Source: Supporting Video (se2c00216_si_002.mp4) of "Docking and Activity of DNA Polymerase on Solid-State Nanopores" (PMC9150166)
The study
The authors drive phi29 DNA polymerase, bound to a primed circular DNA template, onto 5-by-5 arrays of hafnium oxide-coated silicon nanopores (opening about 8 nm, spacing 6 µm), and test whether docked enzyme can still work. There are no cells.

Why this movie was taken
It goes with the activity test. After docking at +200 mV, the bias was switched off, the chambers were rinsed, and nucleotides were added for rolling circle amplification, 90 min at room temperature without bias. DNA was then labelled with SYBR Gold, a nucleic acid stain (green). A bias of −50 mV was applied just before imaging to stretch out any DNA made. Single panel, fluorescence, called real time; the microscope used elsewhere in the study is a confocal. Pores are not marked in the frames. The printed text naming the signal is the authors' label. Scale bar 20 µm. Frame interval and total duration are not stated.

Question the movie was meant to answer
Where is stained DNA seen, what shape does it have, and how does it behave over time under the bias?

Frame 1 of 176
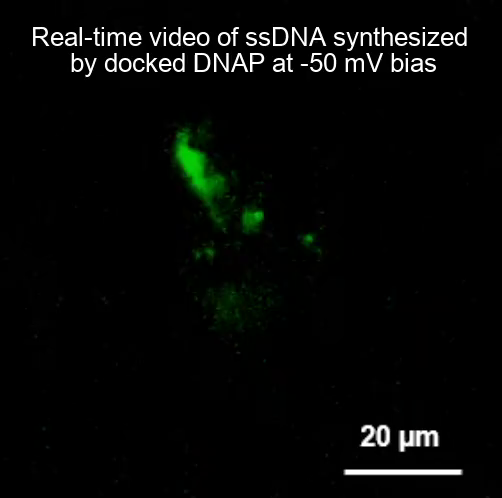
Phi29 DNA polymerase, carried by its primed circular template, was pulled by +200 mV onto nanopores about 8 nm wide, and it should sit at the pore mouths. In other work this enzyme circles its template repeatedly, displacing the strand it has already made, so one complex can spin out a single strand tens of kilobases long, or tens of micrometres if fully extended. Nucleotides were supplied for 90 min without bias. The reversed field, −50 mV, should now drive the negatively charged product away from the pores while any docked end holds it, so the movie tests whether DNA is tethered and drawn out.

Stained DNA is already present and very unevenly distributed. Most lies in one tapering body roughly 15–18 µm long and several micrometres wide, far too thick for one extended strand, so it is probably many strands or a tangle, broadened by blur. A compact clump lies near its thin end, with two weaker patches and a diffuse haze beyond, perhaps out-of-focus or loosely coiled DNA. No regular 6 µm grid is apparent, and with pores unmarked, attachment cannot be assigned. SYBR Gold also stains double-stranded DNA, so neither single-strandedness nor synthesis by docked enzyme is shown by this frame alone.

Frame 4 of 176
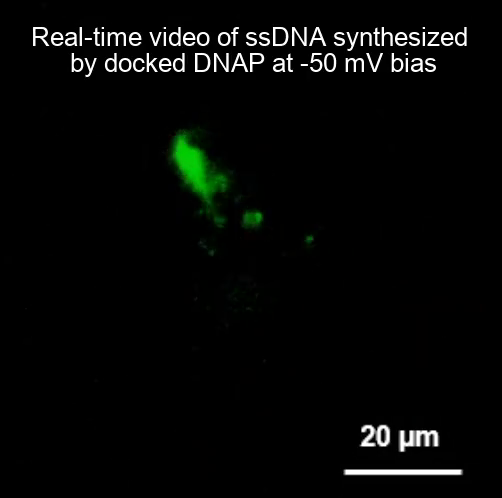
The stained DNA shifts shape as a flexible, loosely packed mass rather than being drawn into a longer strand. The large body becomes more filled in and slightly wider, while its tapering end breaks into a thin wisp and a separate small bead. Its overall reach is about the same, so no net stretching under −50 mV is visible. Segments are probably being rearranged by thermal motion, flow or the field, some moving into focus and others out.

The compact clump and the small outlying patch shrink a little but stay within about a micrometre of where they were, as DNA held at a pore or stuck to the membrane would. The diffuse haze nearly disappears while the main body brightens, so uniform bleaching does not explain it. That DNA more likely drifted away or left the focal plane, which would suit untethered or loosely held coils. The change appears in a single step, so its speed cannot be judged.

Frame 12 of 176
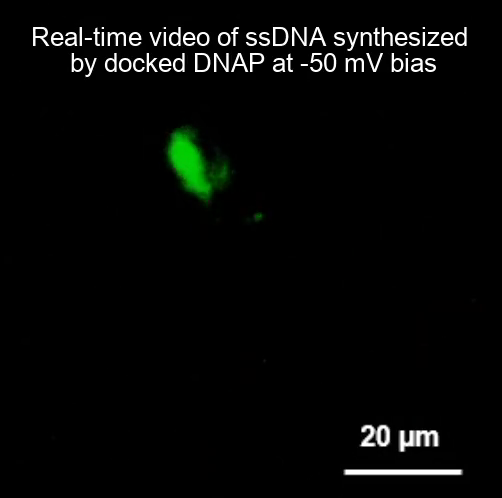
The stained DNA now looks gathered into the main body, with its outlying parts lost from view, so there is still no sign of strands being drawn out under −50 mV. The body becomes broader and fuller without lengthening, and a faint side lobe persists beside it. Its trailing wisp, the bead and the outlying patches disappear almost together, in one abrupt step after smaller fluctuations. A tethered strand recoiling could remove the wisp, but it would not explain separate patches several micrometres apart vanishing at once. A shared cause is more likely: a shift in focus, or flow or the field moving DNA in depth.

The diffuse haze reappeared before fading again, so my earlier suggestion that it had drifted away is weakened; movement through the focal plane fits better. The compact clump shrinks to a spot at its former brighter edge, the position to expect if that part is held at a pore or stuck to the membrane while looser DNA moves around it.

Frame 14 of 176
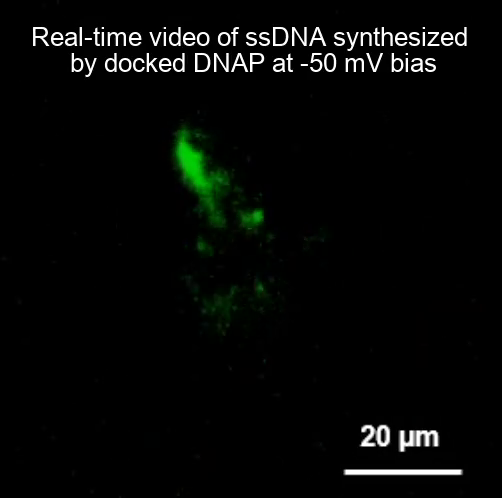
The stained DNA opens out again: the main body narrows from roughly 5 to 3 µm while its trailing wisp, the bead beyond it and the diffuse haze return. The outlying patch beyond the clump comes back only as a trace, at about a quarter of its first brightness. Most of the outlying DNA had therefore not been lost, and a tethered strand snapping back now looks unlikely as the main cause. The wisp restores the reach to about 18 µm, close to that at the start, so this is recovery rather than new extension under −50 mV.

The body thins just as the separate parts brighten, which suggests they lie at different depths and trade places in the focal plane as the DNA or the focus moves. DNA paying out of the body could feed the wisp, but not unconnected patches many micrometres away. The haze returns in a different outline, with a new bright fleck at its edge, so its coils have also rearranged. The compact clump refills beside its persistent bright edge, which has stayed in place, as expected if that point is anchored, whether at a pore or merely stuck to the membrane.

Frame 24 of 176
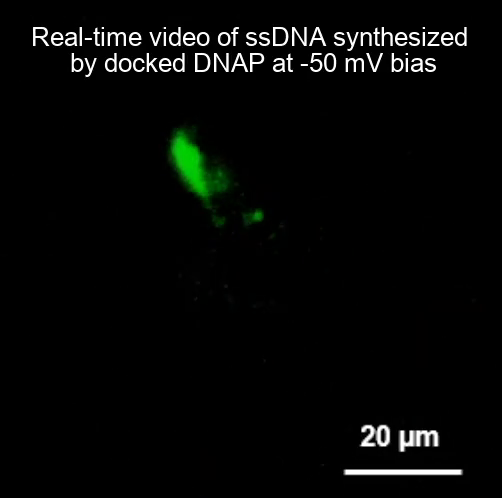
The stained DNA goes through a second, partial cycle of gathering, again without lengthening under −50 mV. The wisp trailing from the main body thins gradually and then breaks, leaving a terminal blob where its end had been; the blob is clear at the break and then fades. The overall reach stays near 18 µm. If that wisp were one strand being pulled straight, its end should move outward; a fixed end suggests DNA held or stuck there, with the looser stretch between moving out of view. The body then abruptly broadens to about 4.5 µm.

The bead beyond the wisp behaves differently: it keeps its place at first, fades, and a spot then shows about 2.5 µm farther on before disappearing. Either that DNA shifted, as a loosely held coil could, or another segment came into focus. The haze dims and spreads into a broad band while the wisp is thinning, partly recovers after the break, and finally almost vanishes as the body fills. A focus shift alone, which I favoured earlier, does not explain all this; loosely held coils are probably also being rearranged by flow, the field or thermal motion. The compact clump again shrinks toward its bright edge, which strengthens the case for an anchor there, though not necessarily a pore.

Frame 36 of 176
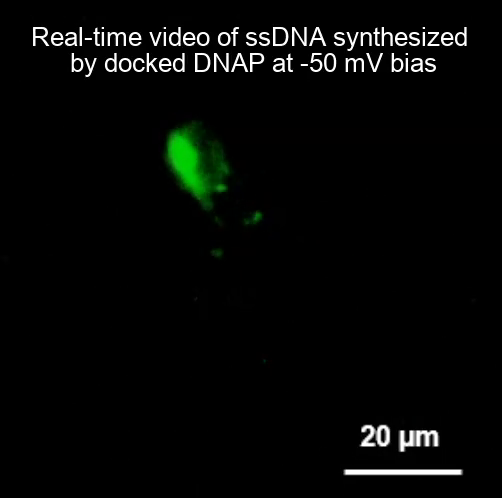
The stained DNA spreads sideways rather than drawing out under −50 mV. Its faint lobe extends along the flank toward the broad end of the body, while the dense core becomes shorter and rounder. Loosely packed coils are probably being loosened from the mass or moved into focus; a single strand pulled taut should narrow and lengthen instead.

Two compact spots also appear. One comes back abruptly about 6 µm beyond the blob at the old wisp end, at the place where a spot showed briefly just before, then stays put while its brightness fluctuates. Return to one place suggests DNA held there, at a pore or by sticking, that goes in and out of view. The other appears later at the lower edge of the lobe. Neither is seen travelling outward or joined by a visible strand, so new synthesis is not needed to explain them. The blob ending the wisp fades to a trace, so its being an anchor is now less certain. The clump dims but keeps its bright edge in place, still consistent with attachment there.

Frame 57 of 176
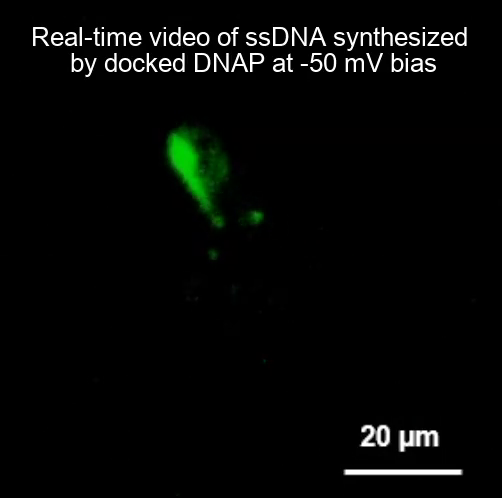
The stained DNA re-forms its tapering tail and, after one further break, holds that shape, so this looks like another recovery rather than fresh drawing-out under −50 mV. The tail ends in a small blob where the faded trace had been, with overall reach about 18 µm. This revises my doubt about that blob: repeated return to one place suggests the DNA end is held there, at a pore or by sticking, while the slack stretch between goes in and out of focus.

The side lobe persists as a grainy, rounded veil beside the dense core, probably loose coils that have not been pulled into line. The spot at its lower edge vanishes, returns briefly to the same place within a fraction of a micrometre, and goes again. DNA merely drifting through would be unlikely to return so exactly, so this segment may be locally held too. The isolated spot beyond the tail becomes smaller and rounder and shifts by under a micrometre, so it may also be held. The clump keeps its bright edge, with no visible growth to indicate continuing synthesis.

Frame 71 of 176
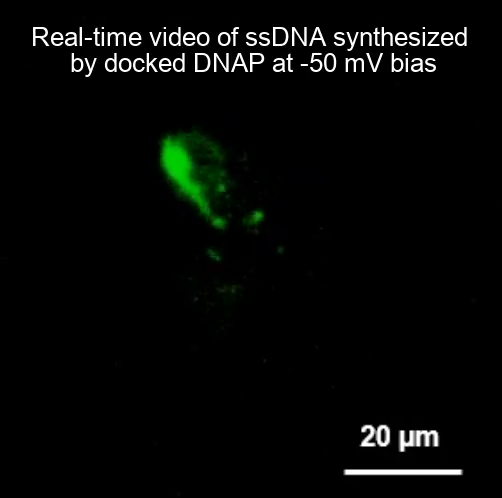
The stained DNA bends rather than stretches under −50 mV. Its shape holds roughly steady through most of the interval, then in the last step the broad end shifts about 1 µm away from the side lobe and the body bows slightly. The blob ending the tail stays put while becoming brighter, and overall reach remains near 19 µm. A flexible mass swinging about a held end would do this, which modestly supports an anchor at the blob, although a single step this small could also be thermal motion or flow. The blob's extra signal could be slack gathering at the hold or coming into focus.

The side lobe shrinks to a faint patch, then spreads again into a wide, hollow-looking veil with a spot back at the same place on its lower edge. Loose coils are probably shifting in and out of focus around a held segment. A faint spot appears late, several micrometres beyond the clump, and sparse haze partly returns; neither is seen arriving from the body. The clump's bright edge stays in place, as attached DNA would.

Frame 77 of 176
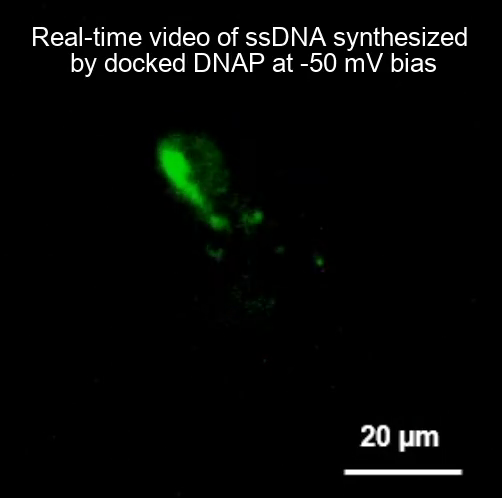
The stained DNA mass swings a little further about its tail end and fluffs out, still without being drawn into a longer strand under −50 mV. The broad end creeps sideways by about 0.6 µm in the first images and then stays there, while the terminal blob keeps its place, widens and brightens. This continues the earlier bend about the same point and modestly strengthens the case for a held end there. The dense core shortens at its broad end, and the veil becomes smoother and wraps around it, probably because loose coils relax or come into focus. The spot at the veil's lower edge fades into it.

A new compact spot appears abruptly at the end, about 7 µm beyond the faint spot past the clump. It has no visible track or connecting strand, so DNA drifting into focus is likelier than synthesis. Neighbouring spots lie roughly 5–7 µm apart, near the pore spacing, but do not form a convincing square grid. The clump changes shape around its fixed bright edge, as before.

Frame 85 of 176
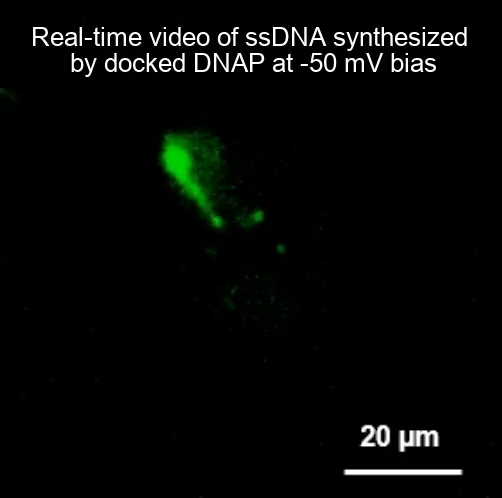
The stained DNA swings back about its held tail end, so the earlier sideways bend was reversible, not steady displacement under −50 mV. The broad end returns about 1 µm toward the veil over several successive small steps, while the terminal blob stays put. The tail briefly breaks next to the blob, rejoins, and ends as a thin, straight taper. It looks straighter and tauter, but overall reach does not increase, so slack coming into focus explains it as well as tension does. The veil again hollows and fills, as loose coils would.

The isolated spot far beyond the clump disappears, returns to the same place and disappears again, so my suggestion that it was drifting DNA is weakened; it is probably locally held. The patch below the tail brightens and dims with it, while the faint spot between that far spot and the clump is clearest when both are weak. A small shift or tilt in focus could produce this, without any DNA being made or lost.

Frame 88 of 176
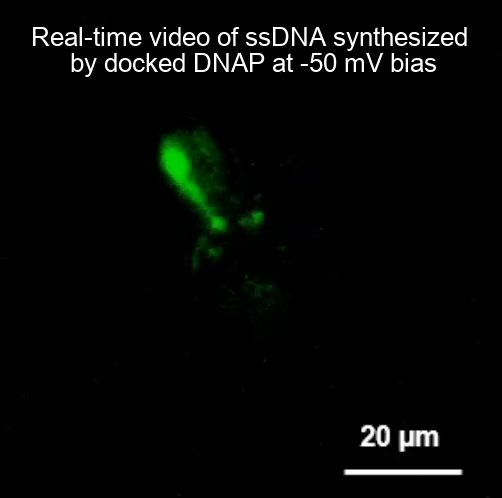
A thin strand of stained DNA comes into view near the held tail end, the first filament-like piece since the tail itself. It appears from one image to the next as a slightly curved line about 5–6 µm long, beside the patch below the tail. It could be one extended molecule or a thin bundle. A gap of 2–3 µm separates it from the terminal blob, so it cannot be called DNA paid out from there. Synthesis is an unlikely source: in other work phi29 polymerase adds about 80 nucleotides per second (PMC4402526), so this length would take minutes, and a growing strand should pass through shorter lengths. DNA swinging or drifting into focus fits better.

The broad end swings about 0.6 µm away from the veil again and rounds off, while the blob widens in place and the tail beside it thins, with no gain in overall reach. The patch brightens and the distant haze condenses as the isolated spot past the clump dims, again suggesting DNA at different depths trading places in focus.

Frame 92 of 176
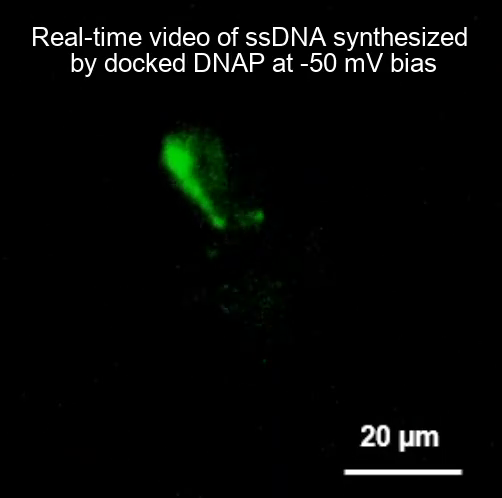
The thin strand is a brief visitor: it is gone in the very next image, and the patch beside it dims to a faint spot. The strand is never seen lengthening or retracting into the held blob, so DNA swinging or drifting through the focal plane still fits better than a product being paid out by docked polymerase.

The tail then fills in beside the blob and straightens into a continuous taper, as the blob narrows in place. Overall reach stays near 19 µm, so this is slack returning to view or mild straightening, not net extension under −50 mV.

The clump's loose DNA fans out toward the blob as a faint band, while its bright edge stays fixed. That suggests slack coils held at the edge, and the band nearly bridges the roughly 7 µm to the blob. The two could share DNA, but no continuous strand shows it. The distant haze scatters into weak specks.

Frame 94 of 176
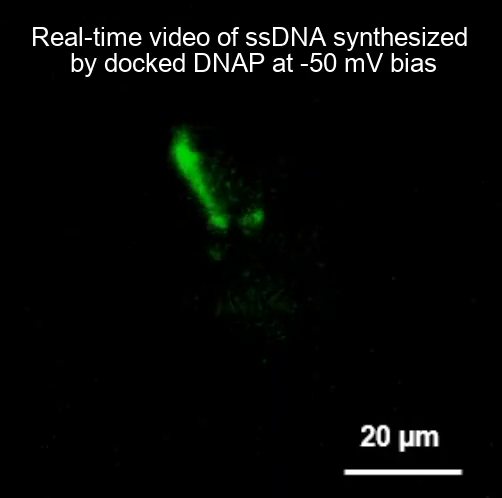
The stained DNA swings about its held tail end again and slims sharply, but it still isn't drawn out under −50 mV. From one image to the next, the broad end shifts about 1.2 µm toward the veil and the body narrows from about 5 to 3–4 µm, with a faint tip at its far end. The terminal blob stays put and overall reach remains near 19 µm. Pulling loose coils into line could narrow the mass, but should also lengthen it.

The veil breaks into sparse specks while the blob, the patch below it and the distant haze spread or brighten. The same trade-off accompanied the earlier narrowing, so a change in which depths are in focus probably contributes, although the swing suggests real movement too.

The clump's loose DNA thickens beside its fixed bright edge, and the faint band toward the blob withdraws, leaving a clear gap. This weakens my suggestion that the two share DNA.

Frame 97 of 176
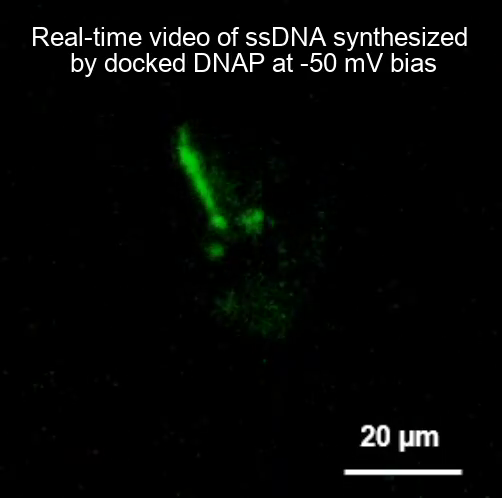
The stained DNA now takes its slimmest, straightest form so far, yet its ends stay almost where they were, so it still isn't being drawn out under −50 mV. From one image to the next, the body narrows from about 3–4 to 2–2.5 µm, and its far tip sharpens into a thin extension. The terminal blob tightens in place, and overall reach stays near 19 µm. Tension could align the loose coils, but even this width is too great for one resolved strand, so a bundle or partly collapsed mass remains likely.

The patch below the blob condenses into a bright, round spot about 5 µm away, at nearly the same place as before and with about three times the signal, which suggests locally held DNA. The distant haze also brightens into a broad, grainy cloud, and the clump fills out beside its fixed edge. Faint speckle far from any DNA rises at the same moment, so part of this gain is probably overall brightness or contrast, and the rest a change in the depth in focus with some real rearrangement. None of it requires synthesis.

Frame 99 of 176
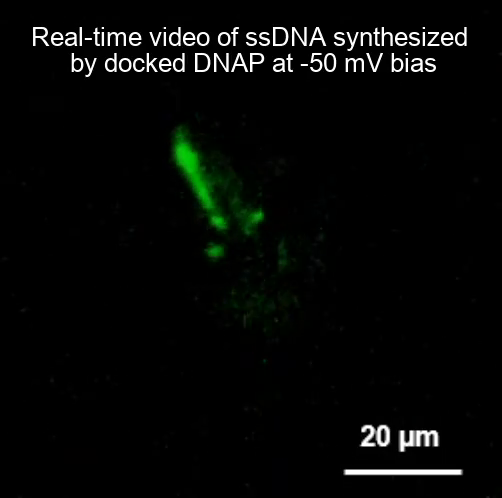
The stained DNA partly relaxes from its slimmest form, with slack gathering at the broad end instead of the mass being drawn out under −50 mV. From one image to the next, the body widens from about 2.5 to 3 µm, its thin tip blunts and its broad end shifts by well under 1 µm. The terminal blob stays put while the tail beside it thins and dims, and overall reach hardly changes, so the slimming was reversible, as expected of flexible coils about a held end.

The haze fades and the clump's loose DNA thins beside its fixed edge as the body fills, repeating the earlier trade-off. The patch below the blob, however, stays bright in place, so the outlying DNA does not all fade together; it probably lies at a different depth from the haze or is more firmly held. A faint veil now spreads from the body's flank toward the clump, and a weak streak appears beyond it, but neither shows a traceable strand or new synthesis.

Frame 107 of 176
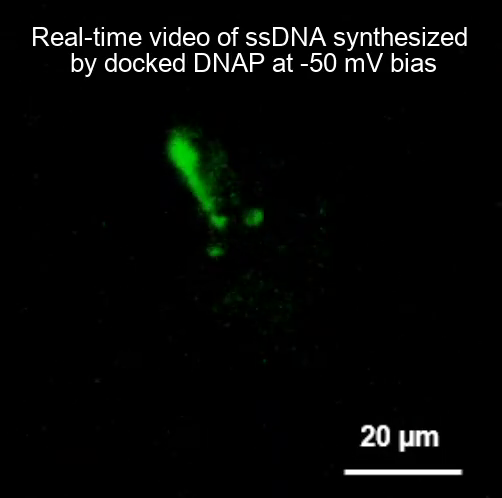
The stained DNA goes through another slim-then-gather cycle, again with no net drawing-out under −50 mV. The body first slims to about 2.5 µm as its tail rejoins the held blob, and stays slim through several images. In the last step its broad end fills out to roughly 4 µm and shifts outward by less than 1 µm, swallowing the thin tip. Reach stays near 19 µm and the blob remains in place, so flexible coils are probably relaxing or coming into focus about the same hold.

The clump's loose DNA draws in over several steps, beginning before the body swells, leaving a compact oval about 3 µm across beside its fixed edge. That timing points to local recoiling, not only the shared focus trade-off. The patch below the blob flattens in place. The streak beyond the clump gives way to a spot that dims as the body fills. The spot sits where one came and went earlier (frames 71–88), so it is probably a locally held segment and no new strand. Clump and patch lie about 6 and 5 µm from the blob, near the pore spacing, but three points cannot establish a grid.

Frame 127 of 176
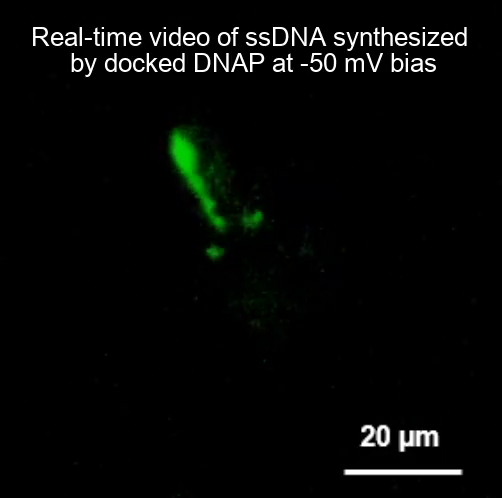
The stained DNA mostly holds its form, with its tail joined to the terminal blob again, so a fairly stable shape persists under −50 mV without net drawing-out. The notch beside the blob closes early, and by the end the blob merges into a narrow, slightly beaded taper. Overall reach stays near 19–20 µm and the tip moves by only about half a micrometre, so slack coming into focus or mild straightening explains the join better than added DNA. A weak spot shows for a few images at the veil's lower edge, at the site used before, which again suggests a held segment there.

The distant haze waxes and wanes several times. At its strongest it more than doubles while the body's width hardly changes, so body and haze are not simply trading places here. Faint speckle far from any DNA rises with it, so overall brightness or contrast probably contributes, along with loose coils entering focus.

The clump's compact oval loosens gradually into faint DNA beside its fixed bright edge, so the earlier recoiling was reversible, as expected of slack coils on a held point. The patch below the blob changes outline but stays put, which further supports local attachment, whether at a pore or merely on the membrane.

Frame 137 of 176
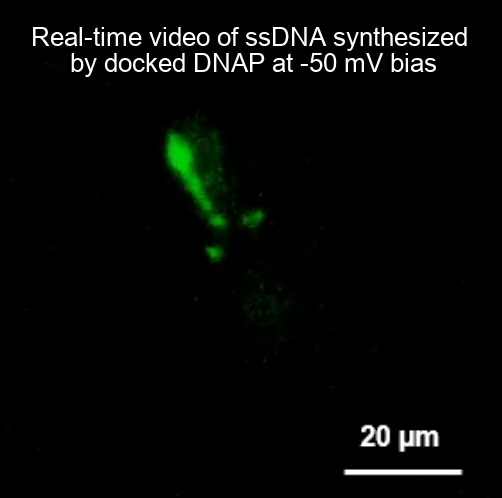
The stained DNA opens into a fan beside its dense core, so loose coils are spreading sideways under −50 mV rather than being drawn out. Over several steps the side veil fills in, broadens and finally reaches 2–3 µm past the broad end, while the core shifts less than 1 µm away from it. The veil narrows toward the terminal blob, which suggests that some of this loose DNA shares the hold there and swings about it. Its faintness could come from strands moving faster than the exposure or lying outside the focal plane, and no single strand can be traced.

The tail thins beside the blob, which widens but stays in place, again as slack leaving view next to a held point would. The core's reach remains near 18–19 µm. The clump becomes a wedge around its fixed edge, and the patch below the blob only changes outline, both consistent with local attachment. The haze stays weak, with no visible sign of continuing synthesis.

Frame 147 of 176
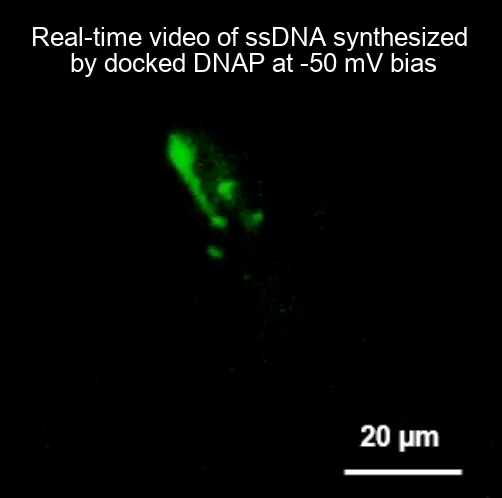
A compact knot of stained DNA forms or comes into focus within the veil of loose coils, while the main body still isn't drawn out under −50 mV. A faint spot flickers there early and vanishes; later the knot appears in a single step, then brightens and widens to about 3 µm without visibly travelling in. It lies within about half a micrometre of the spot that came and went at the veil's lower edge before (frames 36 and 71), so a locally held segment probably gathers slack there or returns to focus. Just then the veil's outer fringe beyond the broad end retreats, so part of the fan may be condensing. Synthesis is an unlikely source for so sudden a gain.

The core slims slightly and its tail rejoins the blob, with reach near 19 µm. The clump dims back to its fixed edge and the patch flattens in place.

Patch, blob and knot now lie nearly in line, about 5.5 µm apart, with the clump off to one side. That is closer to the 6 µm pore spacing than earlier spots suggested, but with pores unmarked it only hints at DNA held on the array.

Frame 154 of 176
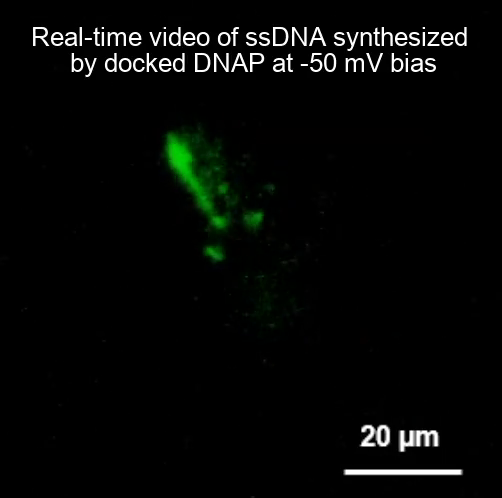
The compact knot of stained DNA proves short-lived: it loses about a third of its area in the next image and then shrinks further to a spot of 1.5–2 µm, staying within about half a micrometre of its place. Distant haze returns as the shrinking starts, so DNA at different depths is probably trading places in focus again. That weakens my suggestion that the fan was condensing into the knot, although the remaining spot is probably locally held.

The veil grows grainier and again reaches past the broad end, as loose coils would, while the core slims slightly at the last step. Reach stays near 19 µm, with no drawing-out under −50 mV.

Blob, clump edge and patch keep their positions, consistent with attachment. The patch widens and gains signal, and a faint bridge to the blob shows in one image, then goes; the two may share slack DNA, but so brief a link cannot establish it or indicate synthesis.

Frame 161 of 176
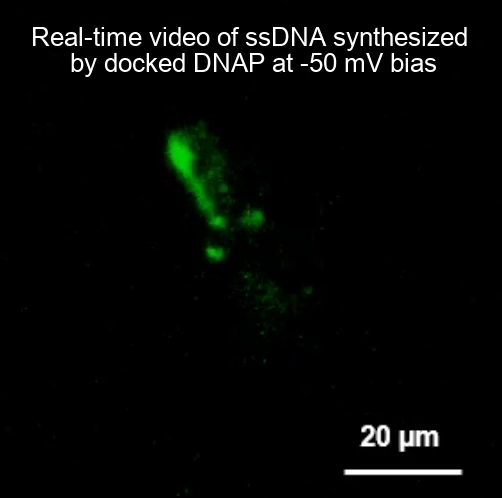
The distant haze of stained DNA becomes brighter and more granular without the main body slimming, so the two do not always trade places. It strengthens over several steps, spreads to within about 5–6 µm of the patch below the blob, and ends with a small spot at its outer edge. Loose coils drifting into focus at their own depth probably explain this better than a shared focus shift alone, and no strand is seen feeding them from the body.

The veil dims midway, taking its faint knot almost out of view, then both return together with a weak projection past the broad end. The knot's return to the same place supports a locally held segment within moving coils. The core's broad end rounds slightly while its tail thins beside the blob; reach stays near 18 µm, so −50 mV still produces no net drawing-out.

The patch rounds up in place, and the clump draws in to its fixed edge, then spreads again, as slack around held points would.

